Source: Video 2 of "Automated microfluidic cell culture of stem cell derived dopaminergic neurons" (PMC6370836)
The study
The authors built a robotic cell culture system and used it to culture human neuroepithelial stem cells, in a protocol meant to turn them into midbrain dopaminergic neurons. The cells are embedded in Matrigel in a microfluidic plate (OrganoPlate); each chip has a gel culture lane beside a medium lane, separated by a ridge (phaseguide).

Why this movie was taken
It is the calcium assay at day 24 of differentiation. Cells were loaded with the calcium dye Fluo-4 (brighter when calcium rises); no stimulus is described. The healthy-donor line (K7) and a patient line with the PINK1 p.I368N mutation were both filmed; the single panel does not say which this is. Intensity appears in false colour, apparently dark blue (low) through cyan and yellow to red and white (high). The lanes are not labelled. Images were taken at 1 Hz; the clock (min:s, top left) runs from 00:00 to 04:59, with the image number at top right. The file has 180 frames for these 300 time points. Scale bar 20 µm.

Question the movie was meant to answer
Does the calcium signal of individual cells change over the five minutes, and if so where and with what timing?

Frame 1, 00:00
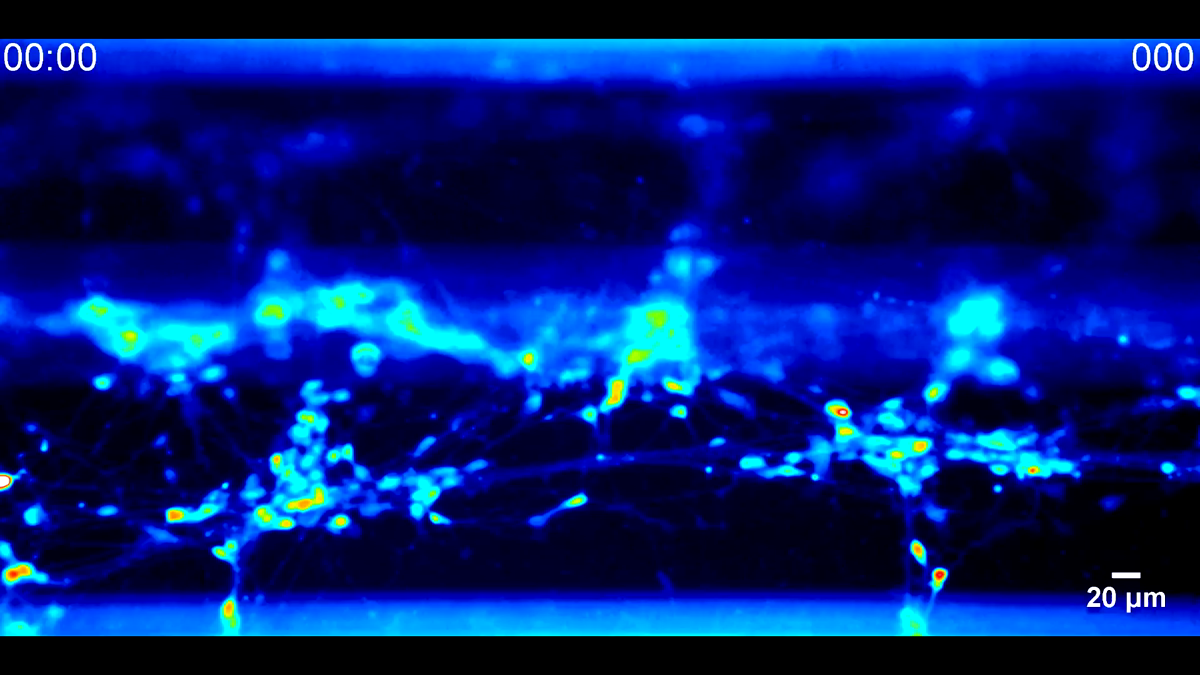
These are human neurons and probably some remaining progenitors, 24 days into a midbrain dopaminergic differentiation, that have organised themselves in Matrigel into clusters of cell bodies linked by neurites. Dense, partly out-of-focus aggregates lie along one band of the chip. Looser groups sit beside it, joined by long, thin processes, some of them bundled, that cross nearly empty gel. Such processes could carry signals between groups, but their presence does not prove working synapses.

In neurons generally, an action potential opens voltage-gated calcium channels, calcium enters the soma within milliseconds, and pumps, exchangers, the ER and mitochondria clear it over about a second or more. Mature midbrain dopaminergic neurons also pace themselves at 1 to 4 spikes per second; L-type channels add calcium entry and robustness but are not essential for the rhythm (PMC7564460). In mammalian neurons lacking PINK1, mitochondria export calcium poorly and overload with it (PMC2724101), so its loss could disturb clearance. With no stimulus described, the recording tests for spontaneous activity; 1 Hz can catch slow transients or bursts but not single spikes.

At this moment Fluo-4 is very uneven: a few compact somata at cluster edges and along processes are far brighter than their neighbours, while neurites are faint. Those cells may be mid-transient, chronically calcium-loaded or dying, or simply rich in dye. Fluo-4 is not ratiometric, so only change over time will separate these.

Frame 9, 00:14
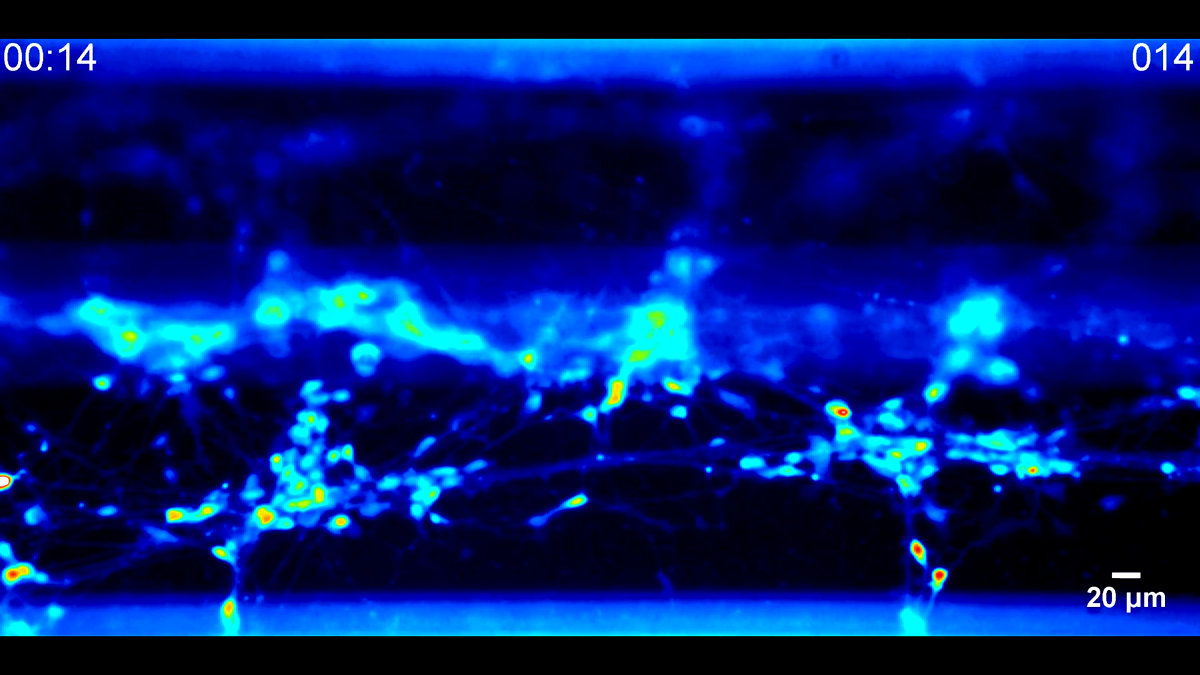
Individual neurons are raising and clearing calcium spontaneously, mostly on their own schedules. At the left edge of the looser left-hand cluster, one soma brightens within about 2 s and then fades over the next 10 s or so. An elongated cell at the base of that cluster declines from the start, as if recovering from a rise before recording began, while its neighbour jumps only between 00:12 and 00:14. In the right-hand group, a soma on the descending process brightens by about 00:05, as does the one at the top of that process, and both are dimmer by 00:14.

Fast rise and slow fall fit calcium entry followed by pumping and mitochondrial uptake. A ten-second fall is long for one spike, so a burst or ER release is more likely; Fluo-4 alone cannot say which.

At least seven somata, spread over both groups, start to rise within the first 5 s, while the field as a whole slowly dims. That could be a shared input or a response to the start of imaging, but with so many active cells it is close to what coincidence would give, and adjacent base cells peak at different times. The dense aggregates barely change, though out-of-focus light could hide single-cell events there. The saturated soma at the left margin stays bright, favouring sustained calcium or heavy dye loading over a brief transient.

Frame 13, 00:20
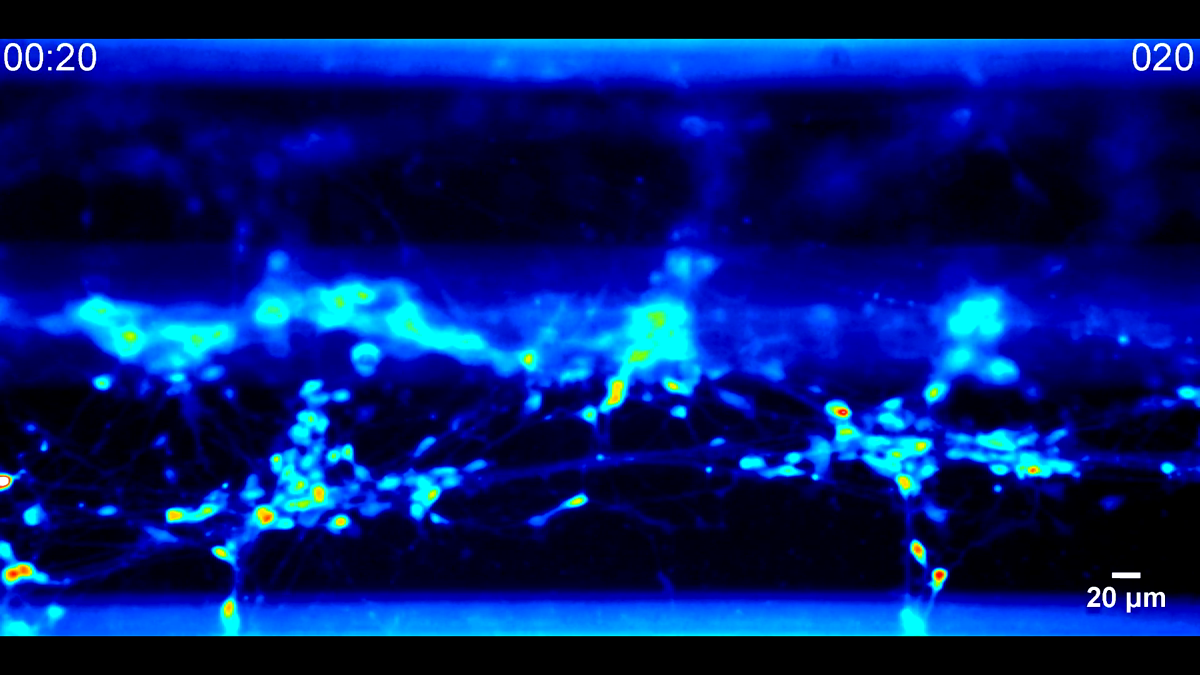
Individual neurons keep firing separate calcium transients, and one now shows the expected time course clearly. Inside the lower left-hand cluster, a soma that was only part-way up at 00:14 peaks at 00:15, then fades over the next 5 s. That shape suggests a brief calcium entry, probably from a short burst of spikes, followed by slower clearance, although ER release could look similar.

One neighbour may share its timing. The bright soma at the cluster base, about 30 µm away, also began its rise between 00:12 and 00:14, but it keeps climbing until about 00:17 and has eased only slightly by 00:20. A common input with different clearance would explain this, as would chance. The elongated cell between them continues its decline. In the right-hand group, the soma at the top of the descending process brightens again from about 00:17 and is still high at 00:20. It had peaked near 00:05, so it is active repeatedly, with about 13 s between onsets.

With timings otherwise staggered, cell-autonomous or local activity fits better than a network burst. The saturated left-margin soma and the dense aggregates remain steady.

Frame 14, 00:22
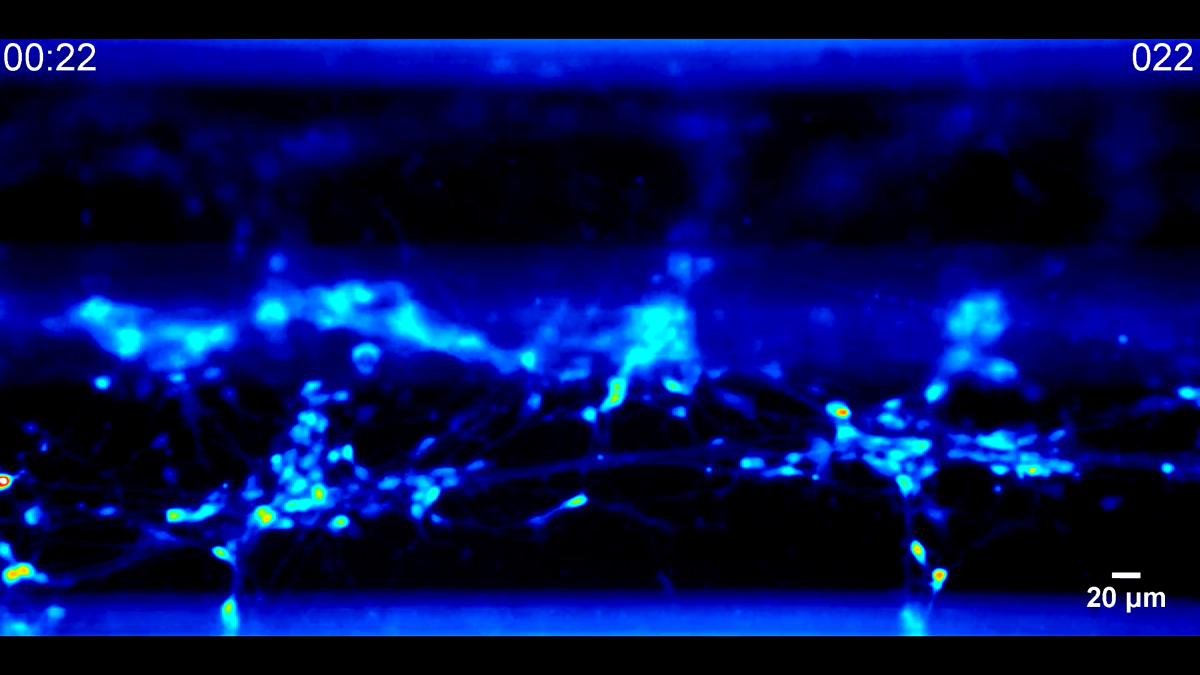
The neurons probably did not lower their calcium together here, although nearly every cell dims between 00:20 and 00:22. The dense aggregates, scattered somata, neurites and haze over nearly cell-free gel all lose signal at once, and so does the lower chip border. Calcium clearance would act on Fluo-4 inside cells and vary from one neuron to the next, so a shift in illumination or detection is the likelier cause, and this is not evidence of network synchrony.

One neuron may also be recovering on its own. In the right-hand group, the soma at the top of the descending process, which had brightened from about 00:17, falls further than the two somata below it. That would fit pumps, exchangers and mitochondria clearing calcium after its rise, but part of the drop belongs to the overall dimming. No neuron clearly starts a new transient, and the saturated left-margin soma stays very bright.

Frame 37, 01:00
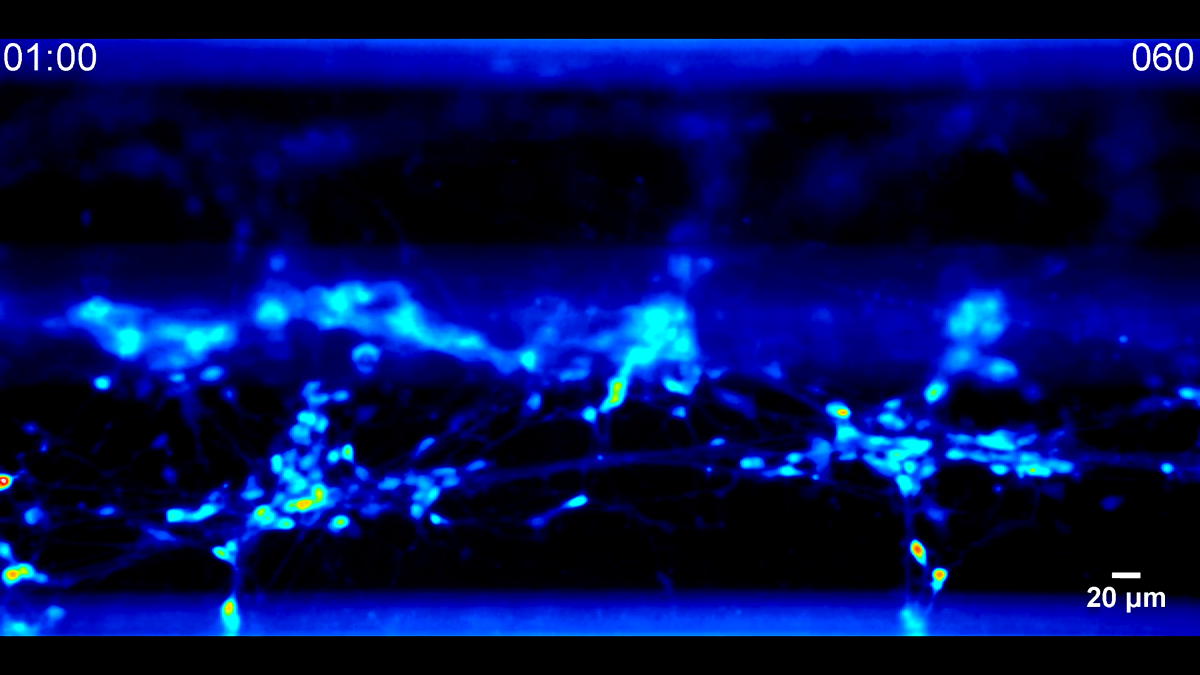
Several neurons are firing calcium transients repeatedly, each at its own pace. The elongated cell at the base of the left-hand cluster is high at 00:29, near baseline by 00:40 and high again at 01:00. If it is the cell already recovering at 00:00, it peaks roughly every 30 s. Between its peaks, a soma inside the cluster rises around 00:40, then one at the left edge is high by 00:47, fading through 00:54. In the right-hand group, a central soma is high at 00:29 and the one atop the descending process at 00:40, so their order is staggered too. A small cell near the far right margin rises around 00:33 to 00:37 and then takes about 25 s to recover.

Returning to baseline between rises shows these cells can clear calcium, which argues against dye overload or death in them. Such slow cycles probably reflect intermittent bursts or ER calcium release, which drives slow spontaneous oscillations in striatal neurons (PMC6927941), rather than dopaminergic pacemaking, which typically runs at a few spikes per second. The aggregates stay steady. The saturated left-margin soma shows no transient, but it slowly dims, as falling resting calcium, dye loss or bleaching would produce.

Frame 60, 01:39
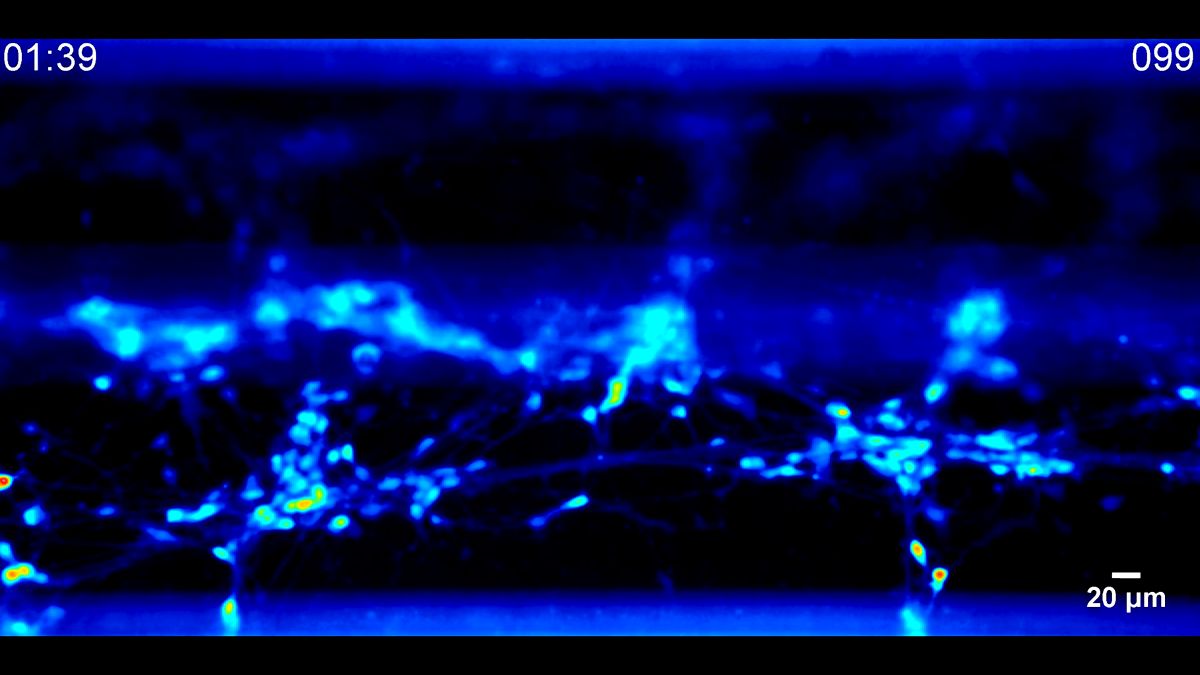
Individual neurons keep generating spontaneous calcium transients, and their rhythm looks less regular than I suggested. The elongated cell at the base of the left-hand cluster is high at 01:00, only partly recovered by 01:10, high at 01:14, low by 01:25 and high again at 01:39. Gaps of roughly 14 and 25 s mean my earlier 30 s cycle was too neat, and one rise can start before the last has cleared.

Activity also appears in other cells of the same area. A soma near the cluster's top peaks around 01:20 and is back down by 01:32, an isolated soma beneath the dense aggregate rises around 01:25, and two somata at the cluster base rise by 01:32. In the right-hand group, a central soma rises from 01:20 and is high at 01:25, when the soma atop the descending process also makes a small rise.

Such irregular, scattered timing fits bursts or ER release set largely within each cell, although weak local synaptic drive remains possible. No calcium wave or shared burst is evident, and the dense aggregates remain steady.

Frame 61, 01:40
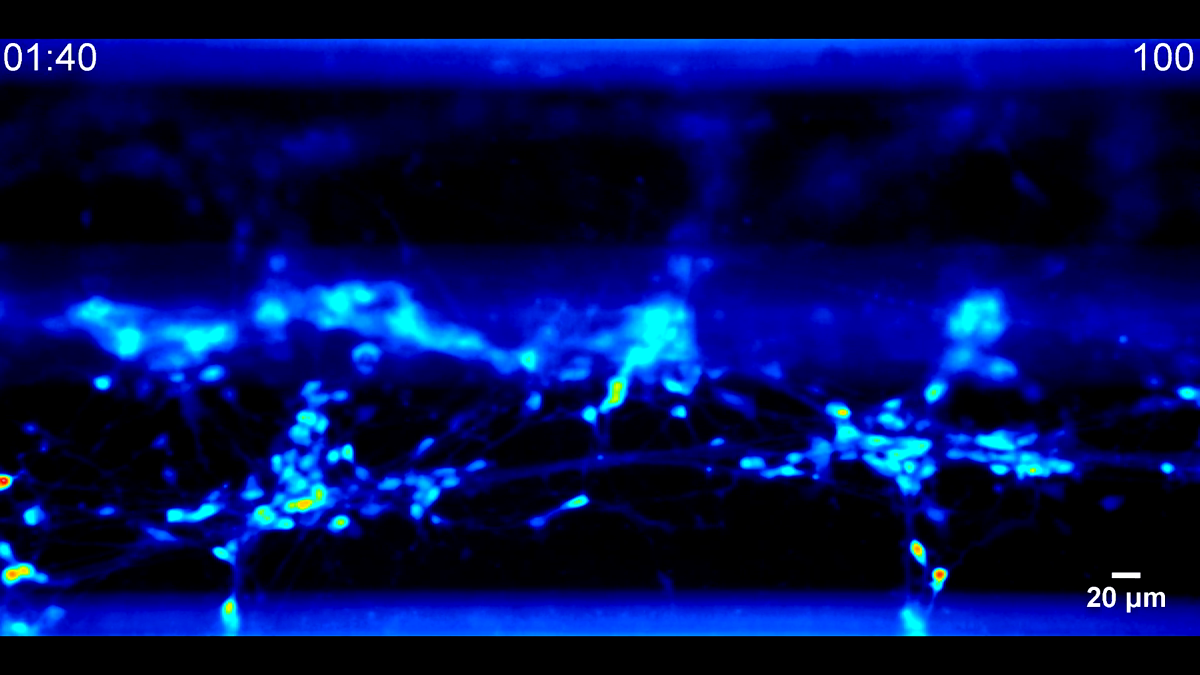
No neuron clearly starts or ends a calcium transient in this one second. The elongated cell at the base of the left-hand cluster holds the high calcium it had at 01:39, and so do the somata around it. A soma near the top of that cluster and another at the tapering end of the dense aggregate look marginally brighter, while one at the cluster base looks slightly dimmer, but these differences are no larger than ordinary frame-to-frame flicker.

A steady signal over one second fits the slow clearance seen earlier: once calcium has entered or been released, pumps, exchangers and mitochondria probably need several seconds to bring it down, and continued spiking could also hold it up. The lack of change therefore does not mean these cells are electrically silent, since 1 Hz imaging cannot resolve single spikes. It adds no evidence for a shared burst.

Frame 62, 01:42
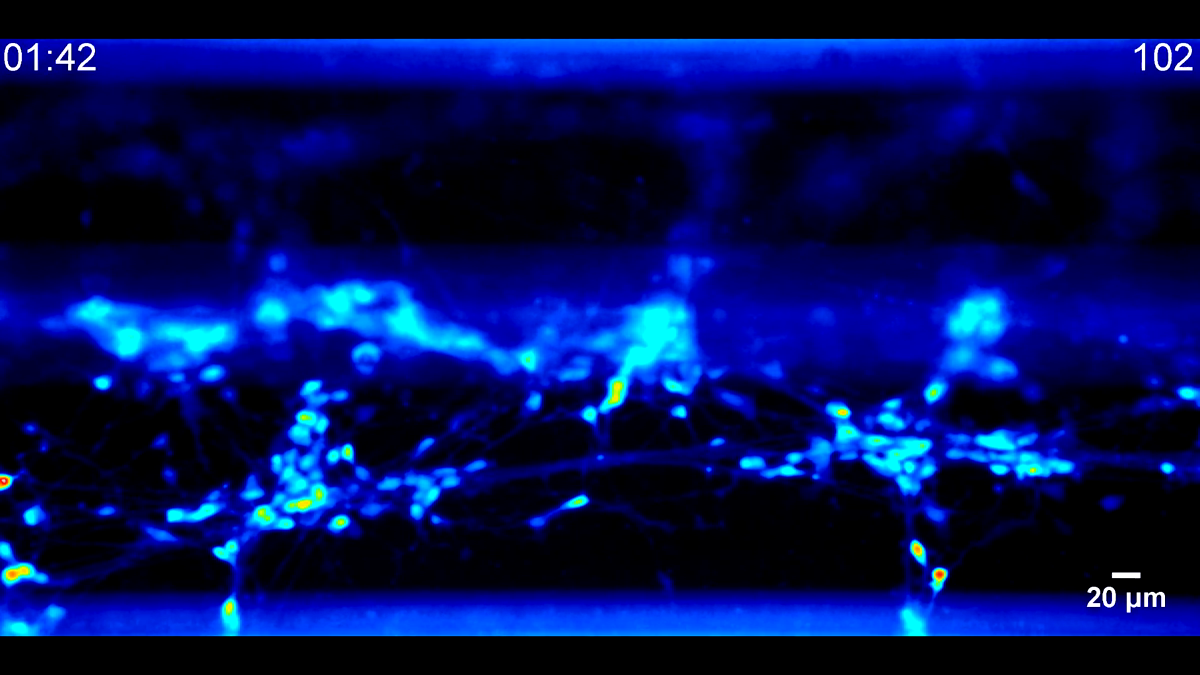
At least three neurons in and around the left-hand cluster are starting to raise calcium. One soma near the top of the cluster, another at its right edge and a small one on the stalk below it gain signal between 01:40 and 01:42, and many cells between them do not follow. The whole field, cell-free gel included, brightens faintly in the same step, which is probably optical, but these three gain several times more than equally bright neighbours. The slight brightening of the upper soma that I treated as flicker at 01:40 may therefore have been the start of its rise. If it is the cell that peaked near 01:20, it is active again after roughly 20 s.

Cells rising within the same 2 s could reflect a shared input or weak coupling, but with so many cells active independently, coincidence is just as plausible, and this sampling cannot tell which led.

The elongated cell at the cluster base is still high but begins to ease, despite the brighter field, so clearance has started there. The right-hand group and dense aggregates show no distinct transient beyond the general step, so this is not a network-wide burst.

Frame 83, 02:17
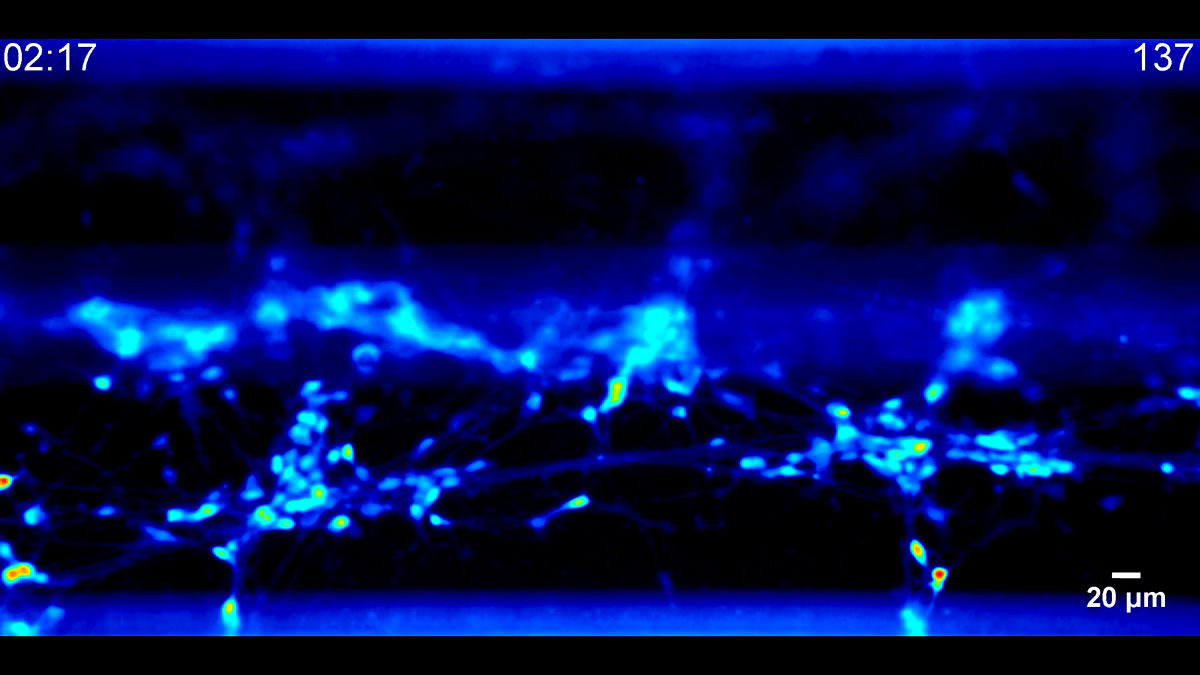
Individual neurons go through further calcium transients, and part of the left-hand cluster shows a hint of local coordination. The elongated cell at its base clears calcium from 01:42 to 01:54, rises again at 02:03 and is low by 02:17. Others in the same cluster rise in quick succession with it: the upper soma, weakly, from 02:02, the left-edge soma at 02:05, and a small base soma by 02:07. Spread over about 5 s, this is no single synchronous burst. Shared synaptic input or gap-junction coupling could link them, since gap junctions synchronise calcium in stimulated cultures of a human mesencephalic line (PMC12607754), but chance remains plausible because other cells between them stay quiet.

In the side group, two somata about 20 µm apart jump together at 01:47, a stronger sign of local coupling, and the stalk soma is high then too. A central soma in the right-hand group is high at 02:17. The cluster's right-edge soma climbs slowly from 01:42 to about 02:05 and only begins to ease by 02:17, more like sustained entry or repeated release than a brief transient.

Repeated recovery argues against calcium overload in the cycling cells, and bursts or ER release still fit. The aggregates remain steady.

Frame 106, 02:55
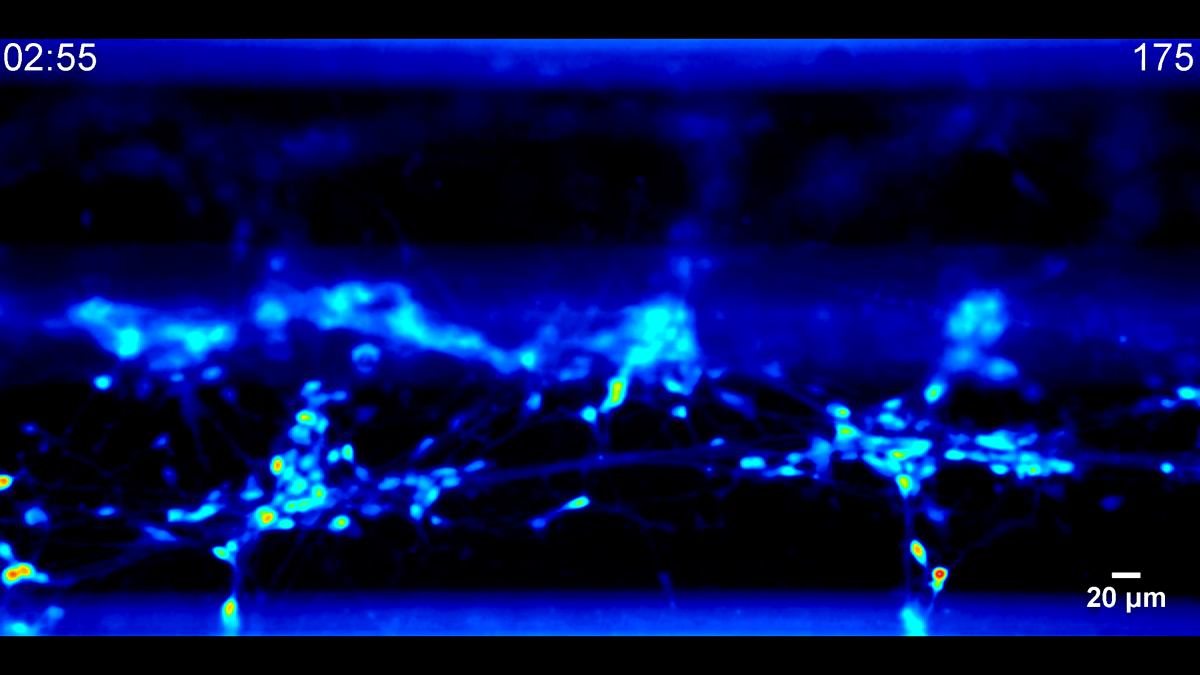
Individual neurons continue their spontaneous calcium cycles, and one has become strikingly regular. The elongated cell at the base of the left-hand cluster starts rises at 02:23 and 02:43, following the one at 02:03, so three onsets fall about 20 s apart, with full recovery between. A steady interval suggests an internal clock, such as ER refilling or slow bursting. The upper soma peaks near 02:37 and 02:55, when the elongated cell is low, so any coupling between them is loose or intermittent.

The left-edge soma is high at 02:42, low at 02:49 and high again at 02:55, so it can clear one rise and start another within about 13 s. The round soma at the cluster's lower corner instead jumps at 02:37 and stays elevated, suggesting prolonged or repeated entry or release, while its small neighbour rises with it but recovers by 02:49.

Between 02:50 and 02:55 about eight somata start rises, some in each group: the upper, left-edge and an interior soma on the left, and the one atop the descending process with several near it on the right, out to the small far-right cell. That resembles a shared event, but so many independently cycling cells would coincide this often by chance. The aggregates remain steady.

